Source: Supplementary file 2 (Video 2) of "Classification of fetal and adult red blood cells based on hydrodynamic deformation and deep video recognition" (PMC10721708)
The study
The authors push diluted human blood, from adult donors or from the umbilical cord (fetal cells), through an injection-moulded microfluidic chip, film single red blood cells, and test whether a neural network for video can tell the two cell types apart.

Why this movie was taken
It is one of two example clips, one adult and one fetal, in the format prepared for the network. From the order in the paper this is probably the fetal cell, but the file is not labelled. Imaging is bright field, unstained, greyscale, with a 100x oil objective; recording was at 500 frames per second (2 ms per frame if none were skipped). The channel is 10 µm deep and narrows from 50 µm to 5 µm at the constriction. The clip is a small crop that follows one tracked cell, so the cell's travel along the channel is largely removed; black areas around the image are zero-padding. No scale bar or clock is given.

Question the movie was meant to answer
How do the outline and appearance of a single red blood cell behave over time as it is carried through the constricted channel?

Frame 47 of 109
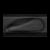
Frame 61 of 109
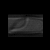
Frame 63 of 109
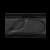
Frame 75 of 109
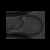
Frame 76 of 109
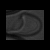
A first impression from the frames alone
The internal axis turns in one sense through confinement and release, in two slowing episodes. Seen: the tail-to-shoulder line steepens in the same direction throughout. By eye it lies about 20 degrees from the flow at frame 47, 35 at 59, 42 at 71, 58 at 81, 65 at 91 and 68 at 96-99. The turn slows inside the passage, restarts at the exit and slows again. Before the lift-off the long axis was turning the other way, towards the flow, so the sense reversed around frames 34-41. The notes measured only the turn after exit and treated the change inside the passage as folding. Inference: one slow reorientation of the dimple or disc plane may run through the whole second half, continuing while the walls hold the outer outline nearly fixed. The shape after exit would then be partly the end of this turn, not only a memory of squeezing. Inside the passage the gap limits the line's height, so part of the angle change there simply follows the far end sliding rearward.

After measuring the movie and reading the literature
Squeezed red cell turns again after leaving gap
In one red blood cell filmed through a 5 µm gap, an internal fold line steepens and almost stops, then steepens again once the channel widens; a later turn across the flow is also seen in the only other cell available, but the turn inside the gap is not.

A red blood cell in a 5 µm gap folds, and here the fold shows as a bright band from the tail on one wall to a point on the other. The first reader saw the line joining those ends steepen in one sense, through confinement and release, in two slowing episodes. In this one cell that holds: 17° at frame 47, 47° at 71, 68° at 99, with no real reversal. The rate drops inside the gap, rises after the exit and drops again. The exact angle in the gap depends on where the tail is marked; from the tip, the line nearly stops at about 34° in frames 64-74.

The idea that one slow turn runs through both episodes is not well supported. In the gap only the far-wall end of the band moves. It slides back about 11 px and saturates, while the middle of the band stays put. This looks like a fold changing shape, perhaps a side dimple opening to the rear. After the exit the outline itself changes, by roughly equal rotation and transverse stretch.

The paper's other clip, the only control, separates the two. That cell's axis stays at 11-14° for over 100 frames in the gap, then swings to about 55° after the exit, in the same sense and mostly as a rotation. So the exit turn is seen in 2 of 2 cells and the turn in the gap in 1 of 2.

What drives the exit turn is untested. The other cell moves about four times slower and turns more slowly, as expected if the widening stream paces the turn. But a check made with one common outline axis gave no usable time constant for the main cell, so proportional scaling is not shown. A free exponential also fits both cells slightly better than a model of a body carried through the wedge. Elastic recovery therefore stays open, and with one cell per speed, cell differences cannot be separated from flow.

The source paper reports none of this; its clips illustrate classifier input and Fig. 3 stops at the inlet. The nearest opened paper, PMC7303906, shows red cells stretching across the flow when leaving a similar constriction, with flow-dependent recovery. What remains new is the tilt of a folded cell followed from gap to wedge, in two cells. I score it as a modest new case of known behaviour. A decisive test is many cells from one donor at two pressures, with position recorded: flow pacing predicts the same angle at the same position, elastic recovery the same angle at the same time after exit.

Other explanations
Elastic recovery on the cell's own clock (about 20% as main cause of the exit change): for, exponentials fit better than the wedge model and the main cell shows transverse stretch at nearly constant area; against, the slower cell turns more slowly, but speed and cell identity are confounded in n = 2.
One continuous reorientation of the dimple or disc plane through gap and exit (about 10%): for, one sense and the same tracked band end; against, near stop in 64-74, only the top of the band slides, and 0 of 1 other cells turn in the gap.
Membrane circulation moving the band end (about 7%): for, wall drag acts rearward; against, it saturates; untestable without a marker.
Tracking or crop artefact (about 3%): against, constant wall spacing, self-tests and the eye check.

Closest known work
Nearest, PMC7303906 (passages opened): human red cells leaving a 5 µm wide constriction into a 50 µm channel stretch perpendicular to the flow and recover exponentially, with recovery time dependent on speed and viscosity (129 to 4 ms). Same: transverse change at a similar exit. Differs: abrupt exit after many teeth and an axis-aligned ellipse index; no tilt angle or internal fold in the passages read. Left as new: the tilt angle of a folded cell followed from gap to wedge, in 2 cells.
PMC6470855 (passages opened): simulated slipper and parachute shapes in a narrow rectangular channel, no tank-treading; steady states, no exit.
PMC10994673 (passages opened): croissant and slipper shapes in confined channels; no exit.
PMC12388591, PMC13303521: openings only, recovery after narrow channels.
Jeffery rotation in straining flow is established knowledge; one search for it in diverging channels found no direct match.

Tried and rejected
Single exponential or straight line through 44-99 (worse). Pure rotation or pure stretch in the main cell (worse than both together). Common outline axis for comparing time constants: failed in the main cell (mask area 245-312 px at the highest threshold against 570-710 at lower ones; axis nearly linear in time) and removed the claimed clean scaling with speed. The band geometry in a check used a wrong column (angles 129-152° discarded); a check repeats it. The automatic tip search landed on the band, so the crop edge was used. Other-movie body axis has 19 backward steps in 82, the largest -0.9°.

